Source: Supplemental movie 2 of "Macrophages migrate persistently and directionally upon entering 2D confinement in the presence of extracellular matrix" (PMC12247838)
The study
The authors load mouse bone marrow-derived macrophages into wells punched in a 1% agarose gel on a glass-bottom dish, film cells that enter the thin space between gel and glass, and test what confinement, fibronectin and the Arp2/3 complex do to their migration.

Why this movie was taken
It is the condition without added cues. The glass is uncoated and the central well holds only medium, with no fibronectin. Cells are not tamoxifen-treated, so functionally wild-type. The field is Zone 2, about one field of view (665 µm) beyond the cell-well edge; (−) means the side of the cell well facing away from the central well. Single grey panel, apparently relief contrast, 20x air objective; no fluorescent marker is visible. The methods give 10 min intervals for 16 h, but no clock is printed and the file may not show the whole run. Whether this is the 1.25 mm (close) or 2.5 mm (far) well is not stated. Scale bar 100 µm.

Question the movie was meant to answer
How do macrophages move under agarose on this side without an added cue, and does their movement have any preferred direction?

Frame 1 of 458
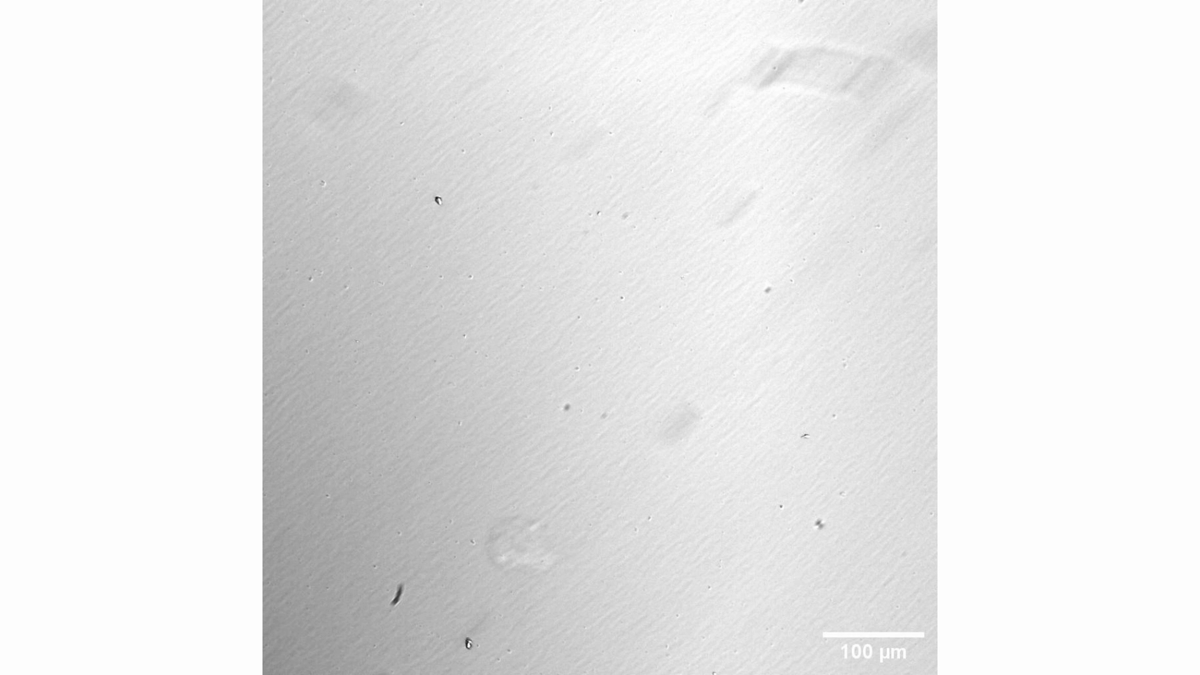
Bone marrow-derived macrophages are amoeboid-to-mesenchymal crawlers that, in this assay, must leave an open well and squeeze between a soft agarose roof and the glass. To advance, a cell has to wedge the gel up while actin polymerisation extends its front and myosin contraction pulls in its rear. In other work, Arp2/3-branched actin builds the broad lamellipodia of macrophages, and integrins grip matrix such as fibronectin. Here Arp2/3 should be intact, and the glass has no added fibronectin, so cells must rely on weak or nonspecific adhesion, proteins from medium or their own secretions, and friction against both surfaces. The central well offers only medium, so any directional bias would have to come from elsewhere: crowding at the cell well, gradients the cells make by secreting or consuming factors, or simply spreading into empty space.

At the start the macrophages have not visibly colonised this zone, about 665 µm beyond the well edge. No cell with a clear body and leading edge is recognisable; the tiny specks are far smaller than a macrophage, and the faint rounded patch, roughly 65 µm across, is probably a gel or surface feature, although a very flattened cell cannot be excluded. The empty space therefore provides a baseline for arrivals.

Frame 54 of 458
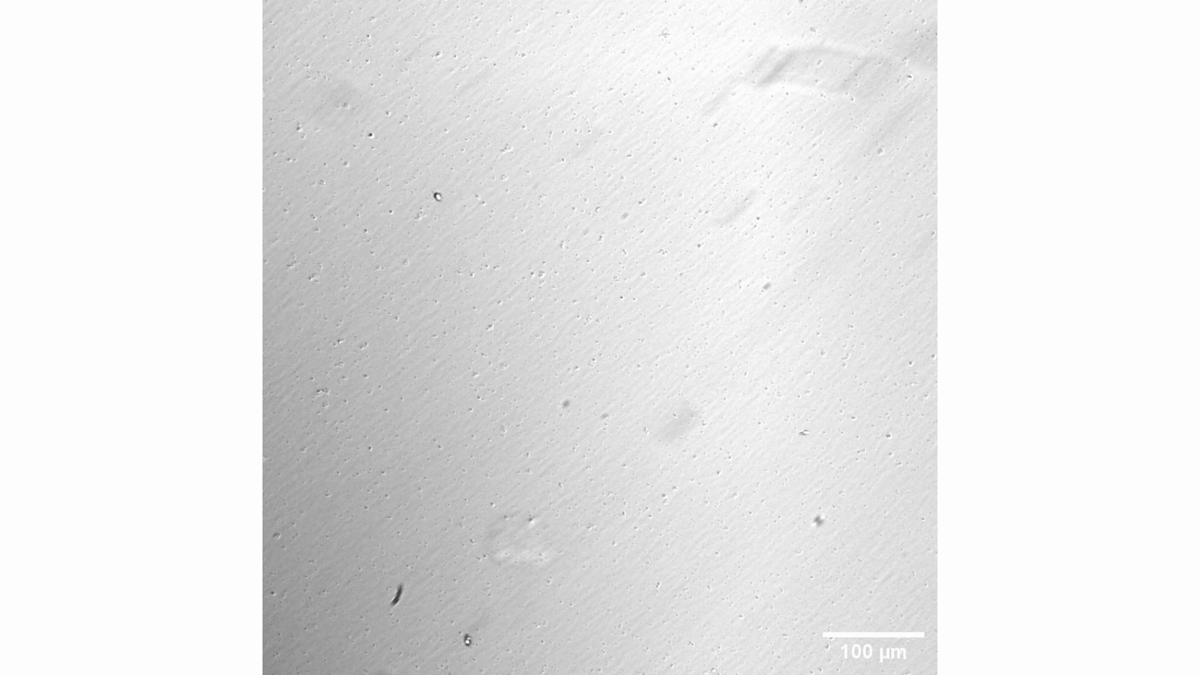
Macrophages still have not reached this zone. No cell body, lamellipodium or trailing rear has entered, so the interval says nothing yet about how they move or whether they prefer a direction. The delay fits the long route, since cells must leave the well and then push under the gel for hundreds of micrometres with no added fibronectin. The file holds each exposure for seven or eight frames, so at the stated 10 min per exposure about 70 min have passed; the movie steps, and cell speeds must be read between exposures.

What does change is the space ahead of them. Specks only a few micrometres across accumulate gradually and stay mostly where they appear, scattered over the whole field rather than as an advancing front. They are too small to be macrophages and are probably precipitate or fine particles settling at the gel–glass interface; vesicles, cell fragments or microbes cannot be excluded. The rounded patch keeps its place and outline without protruding, which strengthens its reading as a gel or surface feature.

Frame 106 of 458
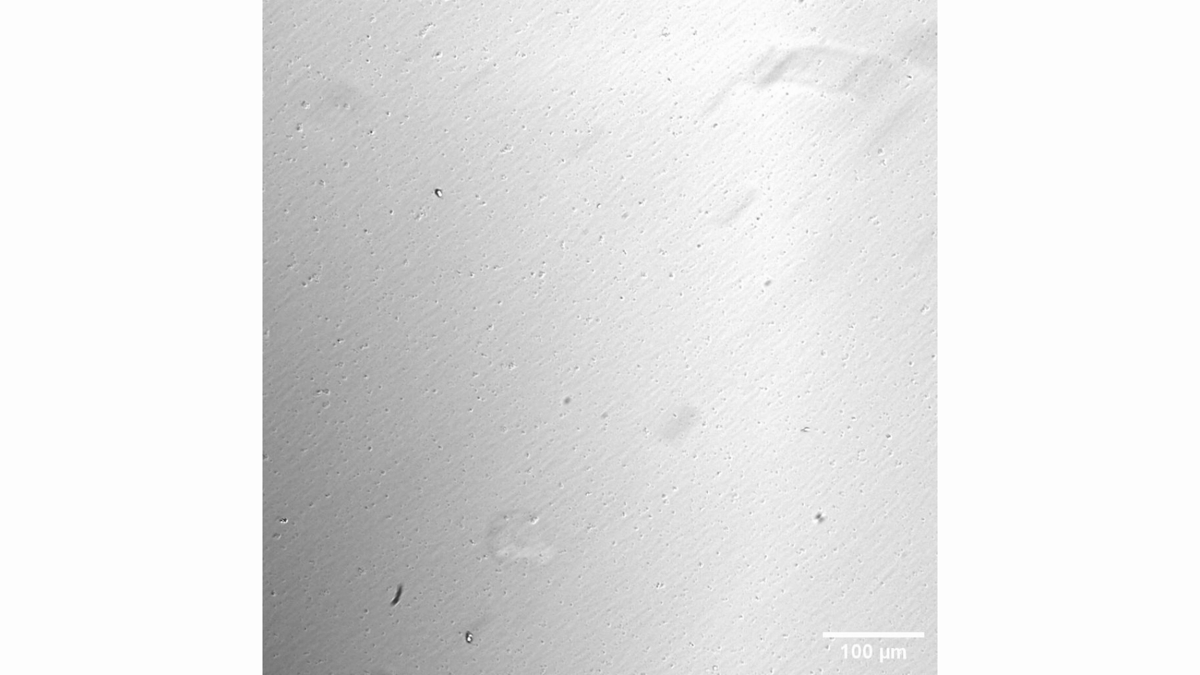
Macrophages have only just reached the border of this zone. After about 140 min the very tip of a curved leading edge, roughly 5 µm deep, shows at one side of the field; no cell body or trailing rear has followed, so the mode of movement and any directional preference remain untested. The long empty period cannot separate slow exit from the well, slow travel against the gel roof on uncoated glass, or too few cells heading this way.

One particle, about 7 µm across, appears early in the interval near the same side and then stays put without spreading or extending a protrusion. It is smaller than a typical rounded macrophage and inert, so it is probably debris carried in or settling, although a cell fragment is possible. The more distinct specks show little further build-up, so whatever deposited them has probably slowed. The rounded patch still neither moves nor remodels its edge, unlike a living, actin-driven macrophage.

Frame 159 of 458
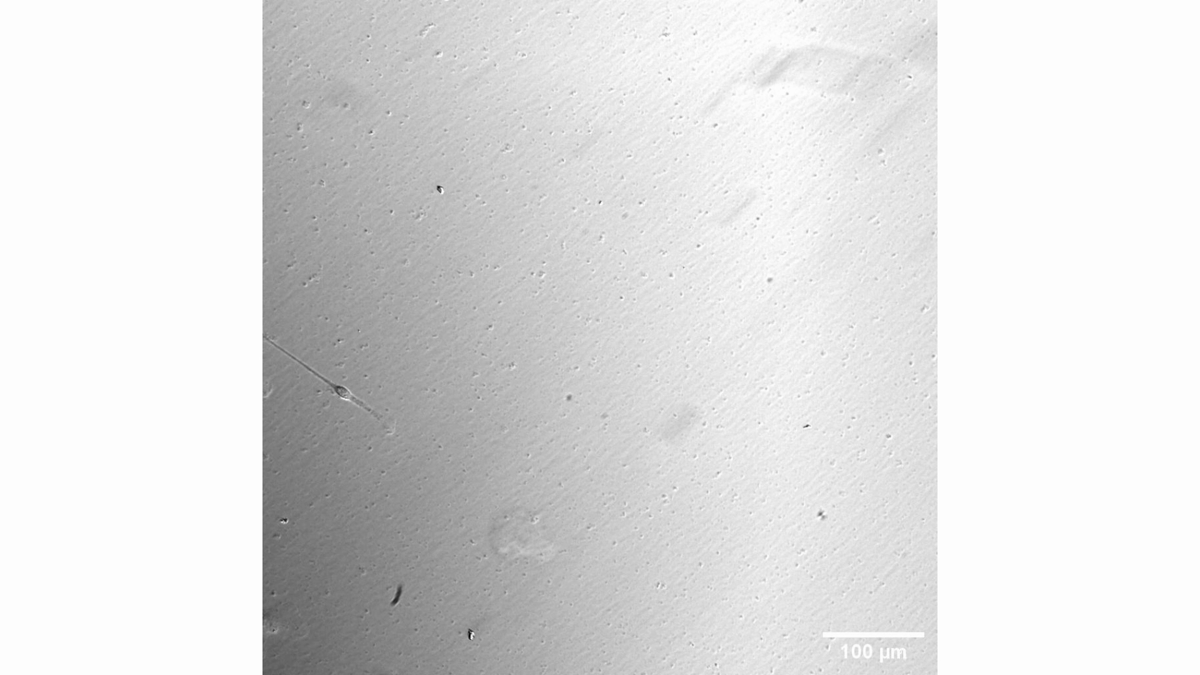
The first macrophage pushes into this zone, so the unloaded, uncoated space can be crossed. A thin, faint leading edge enters first, and the cell body follows behind it. Front and body then keep moving inward along one nearly straight, diagonal path at a steady pace: the body advances about 20 µm between successive exposures, or roughly 2 µm/min at 10 min each. Such constancy suggests that front extension, grip and forward transport of the body stay coupled.

The cell is strongly polarised: a narrow lamella ends in a faint fan about 60 µm ahead of a spindle-shaped body, and a fine tail reaches back at least 90 µm to the field edge. Actin assembly at the fan, probably Arp2/3-dependent, would pull the front forward, while the tail lengthens because the rear detaches or contracts more slowly than the body advances. Without added fibronectin, some grip or friction must still hold it.

Faint crescents at the same edge are probably further lamellipodia arriving. One persistent track suggests entry and outward spreading, but cannot establish a preferred direction.

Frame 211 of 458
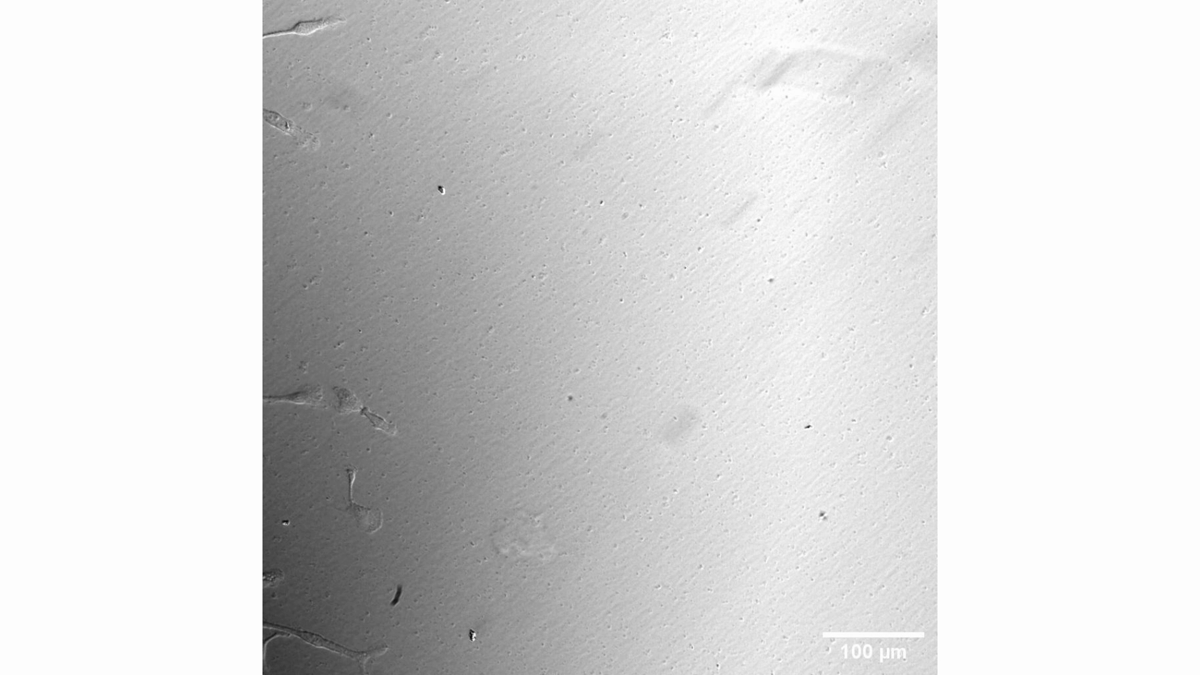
More macrophages now cross into the zone, all from the side where the first entered, so outward spreading is becoming a population behaviour. At the end every cell is within about 130 µm of that edge, and the rest of the field is empty. Paths are not rigid: the second cell, pulled by a broad fan-shaped lamella, travels inward beside the first, then swings to run nearly parallel to the edge, its tail trailing behind. With entry from one side only, this is not yet evidence of guidance by a cue.

The pioneer advances about 45 µm more and frees its long tail, probably by myosin-driven contraction. It then stalls, withdraws its leading process and tail, rounds up, and divides. One exposure shows a compact sphere; the next shows two rounded cells pressed together across a sharp cleft; in the last they respread, one as a fan and one as a narrow cell pointing inward, still meeting at a narrow junction. Rounding to respreading takes only about 20–30 min. Dismantling the polarised front and tail for mitosis therefore stops migration only briefly, and one cell becomes two under the gel.

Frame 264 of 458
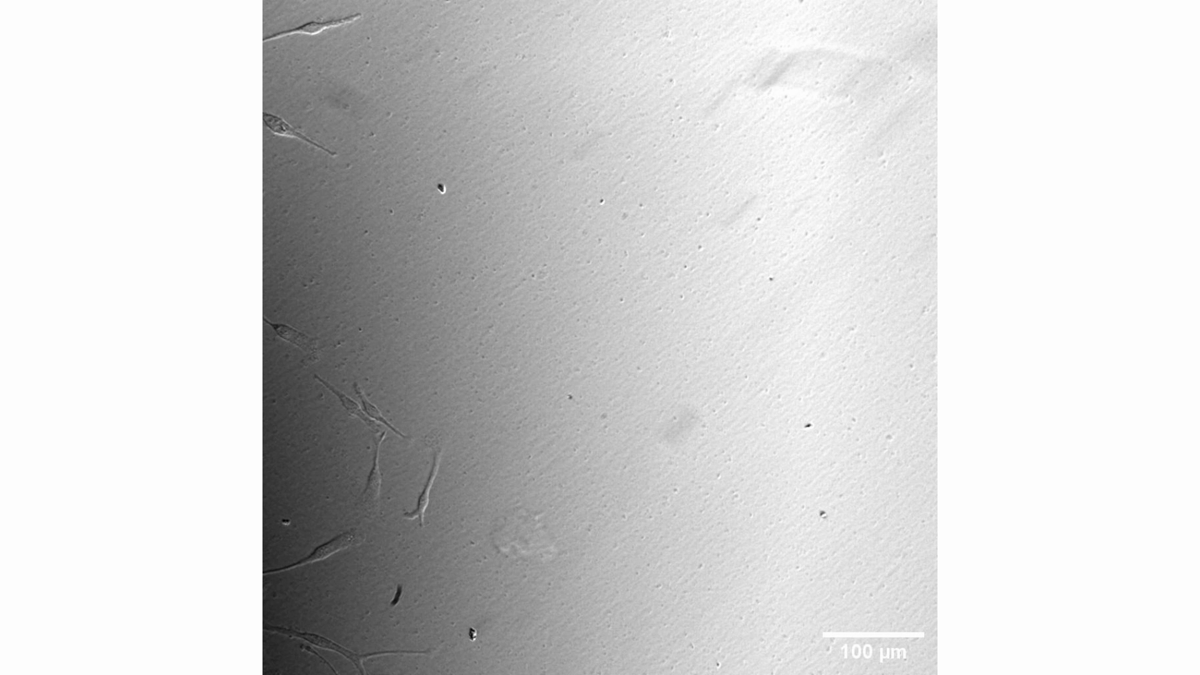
The macrophages keep spreading into the zone, but crawling now includes repeated repolarisation, so the population's spread is more orderly than individual paths. The leading cell splits its broad fan into two opposed processes at right angles to its trailing tail, then pulls the tail in and becomes a spindle almost parallel to the entry edge. Competing actin-rich fronts probably shared the cell's membrane tension and contractile machinery until one axis won.

Entry is still from one side: a new cell arrives lamella first, and another pushes its front roughly 85 µm farther in. Elsewhere, one cell's fan fluctuates and collapses into a thin process while its body barely moves, so protrusion alone does not ensure traction.

The two sister cells stay joined at their narrow junction for about 20 min while they elongate in opposite directions along one line, as daughters often do before they separate. A neighbour then slides across the gap between them and throws out a fan at a right angle, leaving the crowd parallel to the entry edge. Sisters heading apart and a neighbour turning away show no common steering; net inward spread could come simply from one-sided supply.

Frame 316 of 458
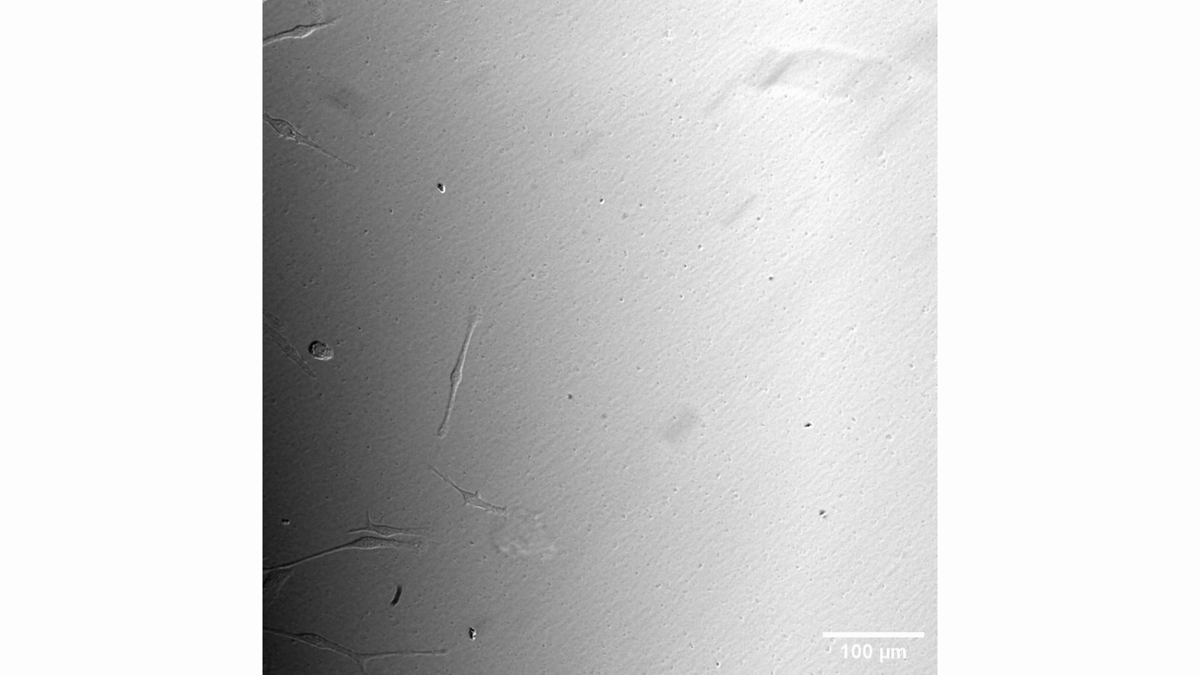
The macrophages now penetrate deeper, but they share no heading, so spread from a one-sided supply still explains the pattern better than steering. The inward-pointing daughter slips past its neighbours, pauses briefly against the former leader's tail, and carries its body about 120 µm obliquely inward, becoming the deepest cell at roughly 200 µm. Its sister fans out, then ends up back near the entry edge. The earlier leader covers about 125 µm almost parallel to the edge: a broad fan leads, then narrows as the cell stretches into a spindle about 130 µm long. Actin-driven pull at its front is probably outpacing rear release.

The cell that had turned parallel to the edge meets a spindle crossing its path. It fans out against that neighbour, then re-forms alongside it and points inward, so contact between cells can reset heading here. Nearer the edge, another macrophage repeatedly extends and thins its front while its body barely advances, again uncoupling protrusion from traction.

A recent newcomer, spread as a spindle one exposure earlier, pulls in both ends and becomes a sphere within about 10 min. This repeats the shape change that preceded the first division, so mitotic entry is the likeliest reading; detachment or stress would look similar until a furrow or respreading appears.

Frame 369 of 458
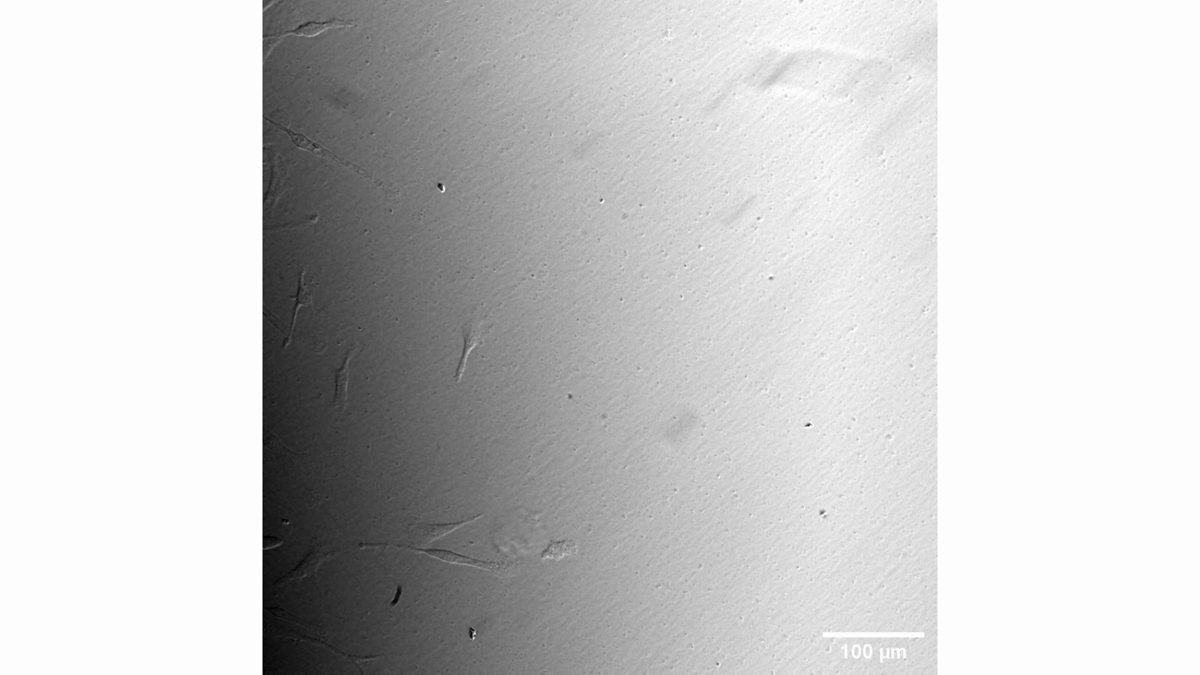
The macrophages deepen their spread while dividing, which adds to their numbers. The rounded newcomer near the entry edge cleaves: one exposure after rounding it is a pair of lobes split by a furrow, and by the next, two cells are respreading with several small processes. A thin strand, probably the remaining intercellular bridge, still joins them as they crawl apart, and it is gone about 40 min after rounding. A neighbouring spindle stays separate beside them throughout the cleavage, so neither daughter is a passer-by. This is the second division seen under the gel.

The deepest cell draws in its tail and passes through the rounded patch, advancing about 100 µm to roughly 290 µm from the edge. It slows and becomes compact and ruffled. The patch persists, so it is a passable gel or surface feature.

A spindle below moves steadily inward about 75 µm, its tail sliding behind, so front pull and rear release are well matched. Its neighbour advances somewhat farther, then withdraws its front and backs up about 50 µm. The former leader halves its length, mainly by rear retraction, probably myosin-driven, while its front creeps ahead and then settles back. Such reversals still favour one-sided supply over steering.

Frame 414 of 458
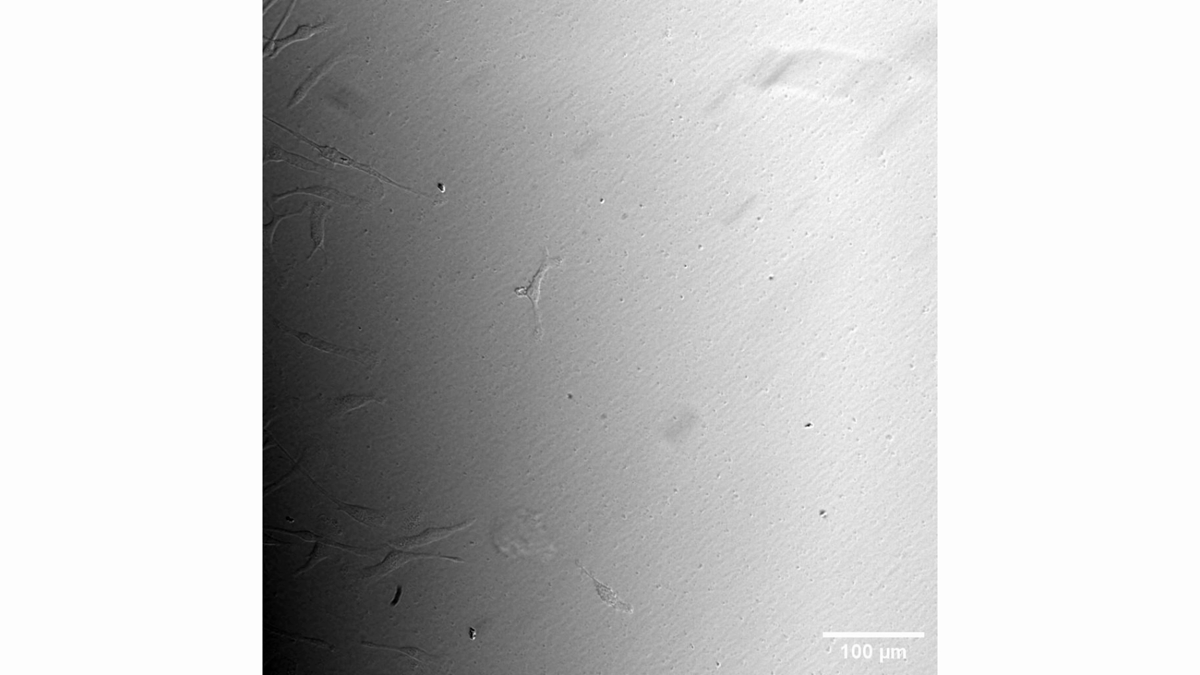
The macrophages keep filling the zone from one side, while individual cells repeatedly lose and rebuild a front. The compact deepest cell sends out several competing arms, keeps one, and becomes a spindle with a thin tail. It travels about 70 µm obliquely and is now roughly 340 µm from the entry edge, so its ruffled pause was probably repolarisation, not arrest.

The former leader advances about 60 µm, then forks: rival fronts drag its body about 50 µm sideways into a three-pointed shape, then stretch it across its new path while its old rear shortens to a stub. Nearer the edge, a daughter of the second division, lying as a spindle parallel to the edge, spreads out and re-forms pointing inward.

Beside the patch, the previously steady spindle reverses: its body slips back about 45 µm, a fan opens at its former rear, and its old leading process then shortens, probably by actomyosin contraction. Front and rear have swapped, so this is active repolarisation rather than simple recoil. Its neighbour goes forward, then back. Several newcomers crowd the entry edge, so continuing supply, perhaps with crowding, explains the net spread without a shared cue.

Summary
Macrophages crossed the space between agarose and uncoated glass, probably using actin-driven fronts, residual grip or friction, and actomyosin rear retraction. The file repeats each exposure seven or eight times, so its 458 frames hold 56 exposures, about 9 h at 10 min each; nothing changes after frame 414.

The zone stayed empty for over 2 h; the first leading edge touched its border at frame 106. That cell advanced steadily at about 2 µm/min, dragging a tail at least 90 µm long (frame 159), then rounded up, cleaved and respread as two cells (frames 196–211). By then several cells had entered from the same side, within about 130 µm of that edge. Fans split, collapsed and re-formed, and by frame 316 the deepest cell, a daughter of the pioneer, was about 200 µm in. A second cell rounded and divided between frames 309 and 354. By frame 414 the deepest cell lay about 340 µm in and newcomers crowded the entry edge, while most of the far field stayed empty. Continued supply, helped by division, spread the population slowly.

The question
Partly answered. The macrophages move as polarised, elongated crawlers with lamellar fronts and trailing tails (frames 159, 211), alternating advance with turning, forking and backing up (frames 264–414). As a population they move net inward from one edge, presumably the cell-well side. Individuals share no fixed heading: one travels nearly parallel to the edge by frame 316, and others reverse by frames 369 and 414. Persistence varies: the deepest cell covers about 290 µm net in 200 min on an almost straight oblique course, close to the pioneer's, whereas the former leader's winding path is about twice its net displacement. This fits persistent but uncued crawling from a one-sided supply, perhaps helped by crowding, but a weak bias or self-made gradient cannot be excluded. In the companion movies the uncoated central-well side also fills from one corner, and uniform fibronectin on this side shows more cells reaching farther. That fibronectin field already held cells at its first frame, so single movies cannot assign the difference to fibronectin; tracked replicates are needed.

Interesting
1. Macrophages divide under confinement. Two cells round up, show a cleft and respread as pairs (frames 196–211 and 316–354), each resuming crawling within about 30 min. Confidence is high that they divide, low for how much this adds to the spread. Test by counting divisions and entries, with and without a division blocker.

2. Front extension often fails to move the body, as when a cell repeatedly extends and thins its front around frame 316. Weak adhesion to uncoated glass could let fronts slip. Confidence is high for the uncoupling, low for the cause. Test with traction or adhesion imaging across fibronectin doses, with and without integrin blockade.

3. A few cells run far ahead while most stay near the edge (frames 316–414), and the deepest one owes its lead partly to its straight course. Leaders could be intrinsically more persistent, or have simply entered early or escaped crowding; contact matters too, since one cell changed heading after meeting a neighbour (frames 271–294). Confidence is low, given few cells. Test by long-term tracking with sparse nuclear labelling at different loading densities, then compare persistence and myosin activity between leaders and followers.

